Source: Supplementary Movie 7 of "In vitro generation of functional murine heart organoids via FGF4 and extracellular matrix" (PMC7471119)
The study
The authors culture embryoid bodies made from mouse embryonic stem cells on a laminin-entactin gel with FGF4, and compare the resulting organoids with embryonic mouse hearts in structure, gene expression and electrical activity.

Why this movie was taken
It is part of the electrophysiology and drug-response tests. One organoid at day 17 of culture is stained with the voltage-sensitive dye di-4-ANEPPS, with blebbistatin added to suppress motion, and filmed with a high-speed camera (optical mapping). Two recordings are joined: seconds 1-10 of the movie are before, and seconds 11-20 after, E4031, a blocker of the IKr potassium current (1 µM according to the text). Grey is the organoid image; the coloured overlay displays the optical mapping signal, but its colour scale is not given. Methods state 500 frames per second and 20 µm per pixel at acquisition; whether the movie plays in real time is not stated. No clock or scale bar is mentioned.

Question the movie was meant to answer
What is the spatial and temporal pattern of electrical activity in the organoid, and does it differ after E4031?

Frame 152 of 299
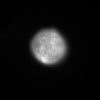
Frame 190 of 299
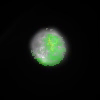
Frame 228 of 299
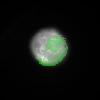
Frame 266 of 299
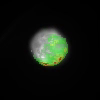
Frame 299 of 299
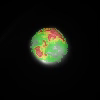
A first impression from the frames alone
Conduction worsens after E4031 although the interval between beats lengthens. Seen: baseline beats recruit nearly the whole ball in one or two frames. After the drug the far half becomes strong about 3 frames after the first start, then 4-5, then 8-9 frames after later starts, while intervals rise from 11 to about 21. Established: slowing caused only by fast firing eases with longer rest, and partial depolarization inactivates sodium channels, so that conduction may come to depend on calcium current. Inference: excitability or coupling falls progressively, perhaps moving the tissue toward slow, calcium-carried conduction. IKr block is usually discussed in terms of repolarization, so a large effect on conduction is unexpected. Playback speed is not confirmed, so no velocity is claimed.

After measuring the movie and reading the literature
Heartbeat wave slows over first drug beats
In one recording of one mouse heart organoid given a potassium-channel blocker, the first beat of a run crossed the tissue nearly as fast as a normal beat, but the next beats crossed more and more slowly and stayed roughly eight to ten times slower than normal, even though the beats came further apart.

What is missing comes first. There is one organoid and one drug recording, unpaced, with no vehicle, washout, membrane potential or view of the back. The cause and mechanism of what follows are therefore untested.

What is seen is clear. An organoid that fires almost as one unit before E4031 becomes, within a few beats, tissue crossed by a slow wave. Fig. 10d carries the same beats on a 400 ms/div axis; matching gives 26.6 ms per movie frame for both halves. Before drug, seven beats at 580-617 ms intervals each activate the visible face in about 25-31 ms. After 1 µM E4031, all seven complete beats start at the left flank. Flank-to-flank delay is 27 ms for beat 1, then 107, 171 and 208 ms, and 192-213 ms for beats 5-7. Peak timing agrees. Over 54 analysis settings, beats 4-7 are 8-16 times slower than baseline, and beat 1 only 1.2-2.6 times. Strict ordering of the first four beats holds in 70% of settings, and there is a plateau, so the reader's 'progressive worsening' applies to the first three or four beats. Beat 1 is also not fully normal: its spread is 80 ms. Meanwhile the interval lengthens from 285 to 568 ms, nearly the drug-free value.

Two inferences follow. Drug present on a mildly slowed first beat means that steady conduction block is not enough; a run of beats is needed. Ordinary rate-dependent slowing should ease with longer intervals, and here it does not. Cumulative loss of excitability or coupling, in tissue made fragile by IKr block, fits best. E-4031 depolarised 13 of 21 human clusters in one study, but left mean conduction time unchanged in another model, and the organoids are reported to express IK1. Calcium-carried conduction is speculation.

The paradox weakens if the run is re-entrant: return time from right to left is fairly steady, so slow transit would itself lengthen the interval. No beat shows a full rotation, and a focal left source is at least as likely.

The paper partly has this. The Fig. 10d legend says propagation speed differs and shows one drug map on a 100 ms scale, which resembles beat 1 or 2; later waves would run off it. The peer review file, file descriptions and reporting summary add nothing on it in the passages read. Nearest known: progressive slowing before rotors in human engineered tissue with E-4031 plus low potassium and magnesium. New here is only the time course in one mouse organoid: a real, under-reported event of a known kind.

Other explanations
1. Drive by re-entry round the unseen back (about 30%). For: time from right half to next left start is steadier (9.7-13.3 frames) than front transit (1-8); front transit accounts for 7.0 of 8.7 frames of interval growth by beat 6. In a circuit a longer interval is a CONSEQUENCE of slow conduction, which removes the reader's paradox. Against: 0 of 7 beats shows a full rotation; the r=0.98 between interval and preceding transit has n=6, both trend, and transit is part of the interval, so it is weak.

2. Drive by a focal left source that warms down, with decremental conduction (about 40%). For: left origin in 7 of 7 beats. Against: nothing direct; would need pacing to test.

3. Two oscillators drifting in phase (about 8%). Against: the band of activity moves through the tissue between them.

4. Display scaling, threshold, baseline drift (about 7%). For: post-drug signal is small and normalised separately, residual green grows late. Against: threshold-free peaks show the same delays, 54 of 54 settings agree on the large effect, and upward drift would advance, not delay, threshold crossings.

5. Playback speed, motion or a different face (under 5%).; registration fits the same face rotated about 33 degrees, only moderately (r 0.67; second peak 0.58 near 210 degrees; mirror 0.49), so wave directions before and after are not compared.

6. Time, dye phototoxicity, blebbistatin or vehicle (about 10%, untestable). Slowing builds in about 1 s, against slow run-down, but the fragile state could still come from them.

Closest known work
Nearest, opened: PMC13710728 (later than the source), human engineered heart tissue with 500 nM E-4031 plus low K+/Mg2+: activation progressively slows, then block, wavebreak, brief rotors. Same kind of event. Differs: human, paced, needs the ionic challenge; 500 nM alone gave no VT-like arrhythmia. LEFT AS NEW: only the beat-by-beat time course, in one unpaced mouse organoid with E4031 as the sole stated challenge, with slowing kept as intervals return to baseline.

Also opened: PMC9981424, guinea-pig heart, E-4031 steepens CV restitution with alternans and block at short paced intervals; here slowing is steady at lengthening intervals. PMC3396384 and PMC7889062, IKr block depolarises hiPSC cardiomyocytes; no conduction maps. PMC6162288, E-4031 did not change mean conduction time but raised its variability; partly contrary.

Not opened: PMC11838751 (listing), shell electrodes that could map the back of an organoid.

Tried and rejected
- Different playback speeds: one scale fits both halves of Fig. 10d.
- Threshold or band choice: large effect kept in 54 of 54 settings; strict beat 1<2<3<4 order only in 70%, so that wording was dropped.
- Movement: 0.15 px or less in nine frames.
- Simple conduction restitution: transit rises as intervals lengthen at both flanks.
- Continued worsening to beat 7 (reader): rejected, plateau.
- Visible rotor or back pathway: none seen. Top/bottom rim flicker is in both halves and was excluded by erosion.
- Speeds are projected, from colour classes at 26.6 ms steps, and are apparent only.

